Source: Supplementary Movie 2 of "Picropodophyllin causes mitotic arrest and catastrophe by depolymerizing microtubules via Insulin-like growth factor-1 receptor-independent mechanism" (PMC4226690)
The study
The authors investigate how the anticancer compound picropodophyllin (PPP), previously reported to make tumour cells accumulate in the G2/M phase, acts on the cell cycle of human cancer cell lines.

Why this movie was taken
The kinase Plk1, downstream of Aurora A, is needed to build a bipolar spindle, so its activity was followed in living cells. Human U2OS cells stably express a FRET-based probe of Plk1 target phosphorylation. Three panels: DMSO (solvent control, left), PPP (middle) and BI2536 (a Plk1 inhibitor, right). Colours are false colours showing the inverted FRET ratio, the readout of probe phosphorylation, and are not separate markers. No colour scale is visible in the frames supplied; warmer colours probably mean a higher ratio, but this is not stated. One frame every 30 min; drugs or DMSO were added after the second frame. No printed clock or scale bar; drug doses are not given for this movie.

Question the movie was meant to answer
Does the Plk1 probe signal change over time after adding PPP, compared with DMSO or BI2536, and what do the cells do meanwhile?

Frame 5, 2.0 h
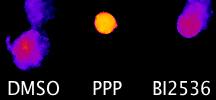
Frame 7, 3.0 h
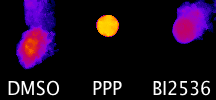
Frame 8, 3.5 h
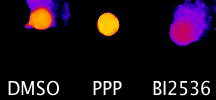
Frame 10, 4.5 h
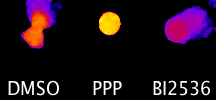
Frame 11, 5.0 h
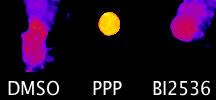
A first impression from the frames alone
Plk1 probe phosphorylation stays high through a long undivided mitosis under PPP. Seen: the cell rounded with drug present and stayed a single sphere without a furrow for at least 4.5 h, with a high, nearly even ratio that never decayed. The DMSO cell went from rounding to division in roughly 0.5-1.5 h. Established: Plk1 is lost when APC/C is released from the checkpoint. Inference: PPP stops the cell within mitosis, downstream of or parallel to Plk1, with the checkpoint probably on. A spindle or microtubule defect is a plausible cause. This separates PPP from Plk1 inhibition, although only one cell per condition is followed.

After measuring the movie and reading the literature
PPP cell stalls in mitosis, Plk1 probe high
One cancer cell given the drug PPP rounded up for division and was still round and undivided 4.5 hours later, with its Plk1 activity probe high throughout, which is what the source paper itself reports: PPP blocks division without switching Plk1 off.

What is untested comes first. The movie follows one cell per condition, without a DNA or tubulin marker, and I found no test in the paper of whether releasing the spindle checkpoint ends the arrest. The checkpoint part of the first reader's reading is therefore inference.

Cells entering mitosis switch on Plk1 and round up; once all chromosomes are attached to a bipolar spindle, APC/C is released, the cell divides and Plk1 is lost (established). The observation holds in 1 of 1 PPP cells. Its probe jumps from a patchy ratio near 2.5 to an even 3.34 on rounding at 2.0 h and is 3.48 at the end of the movie, 4.5 h later. In 10 of 10 frames it is a smooth disc without a furrow. The same shape measure finds the DMSO cell's furrow 1 h after rounding, followed by a fall to about 2.2. Saturation and repeated frames are excluded. The signal rises slightly early in the arrest and not at all from frame 10; two other objects rise similarly but the divided DMSO cell does not, so drift is possible rather than shown. 'High without decay' is the safe statement.

The cause is the ordinary one. In one PPP cell of movie 1 the spindle poles never separate. In one PPP cell of movie 3 a formed spindle collapses, as with nocodazole but not STLC. The paper's averages of at least 7 cells show the same (Fig 6), and its text counts 26 of 26 PPP cells. Nearly all post-PPP cells in Fig 4D stay in mitosis for hours, although one DMSO cell does too.

The source authors already conclude this. Fig 5C shows these cells, and the text says both drugs arrest cells but only BI2536 lowers the ratio, so PPP does not act through Plk1 or Aurora A.

Two cautions. The BI2536 cell was mitotic before drug addition and its signal falls no more slowly than the DMSO cell's does on exit, so slippage is not excluded. The figure's DMSO row comes, by eye, from movie frames 4-11, so its hours axis fits only the drug rows.

Nearest independent papers: PPP raises Plk protein and phospho-H3 in glioblastoma lines (PMC6162497), and nocodazole-arrested U2OS cells depend on continuing PLK1 activity (PMC4728306). Only the length and flatness of one cell's plateau is left, which is expected. The finding is real, ordinary and already published by the source authors.

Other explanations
1. Dying or dead rounded cell with a frozen probe (about 5%). For: no DNA marker, little movement. Against: ratio jumps on rounding as in normal mitosis; area and evenness stay constant without blebbing; population arrest.
2. High ratio reflects another kinase or blocked dephosphorylation (about 10%). For: no Plk1 inhibitor was added on top of PPP. Against: the probe falls with BI2536. That control is imperfect: the cell's fall (3.24, 2.68, 2.41) is no slower than the DMSO cell's exit (3.22, 2.93, 2.50, 2.28). Its body stays roughly round (axis ratio mostly 1.03-1.2, 1.32 once, but segmentation is affected by an overlapping neighbour), so slippage is neither shown nor excluded. The paper also reports a BI2536 fall in G2.
3. Real progressive Plk1 rise during arrest (about 8%). For: significant rise over frames 5-14, and the divided DMSO cell shows no net drift. Against: other objects rise similarly; no rise from frame 10.
4. Chance long mitosis unrelated to PPP (about 3%). For: one DMSO cell in Fig 4D does this. Against: nearly all post-PPP cells do.
5. Saturation or repeated frames: excluded.
6. PPP acting by Plk1 or Aurora A inhibition: disfavoured by the high probe. Eg5: disfavoured since STLC does not collapse a formed spindle.

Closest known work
PMC4226690 (opened, source): same cells, same conclusion; what remains is only the length and flatness of the plateau in one cell.
PMC6162497 (opened, passages): PPP in glioblastoma lines raises Plk protein, cyclin B1 and phospho-H3 at 16 h; blots on populations, no live activity.
PMC4728306 (opened, passages): nocodazole-arrested U2OS cells need continuing PLK1 activity to keep Aurora B at kinetochores; no PPP, no FRET in the passages read.
PMC4462105 (opened, passages): Plk1 FRET biosensor before mitosis; no PPP.
PMC7564076 (opened, passages): PLK1 FRET probe in G2 and damage recovery; no PPP.
PMC3168870 (search abstract only): nocodazole raises cyclin B1/Cdc2 in prometaphase arrest.

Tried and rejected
A steady probe rise during arrest: not sustained (slope 0 from frame 10); my earlier stronger reading of it as shared drift is withdrawn to 'possible', because the divided DMSO cell shows no net rise. Saturation and duplicated frames: rejected. BI2536 as a clean positive control: not accepted, since exit is not excluded. A separate open paper on PPP and tubulin: none directly matching found; the source cites one that I could not open.

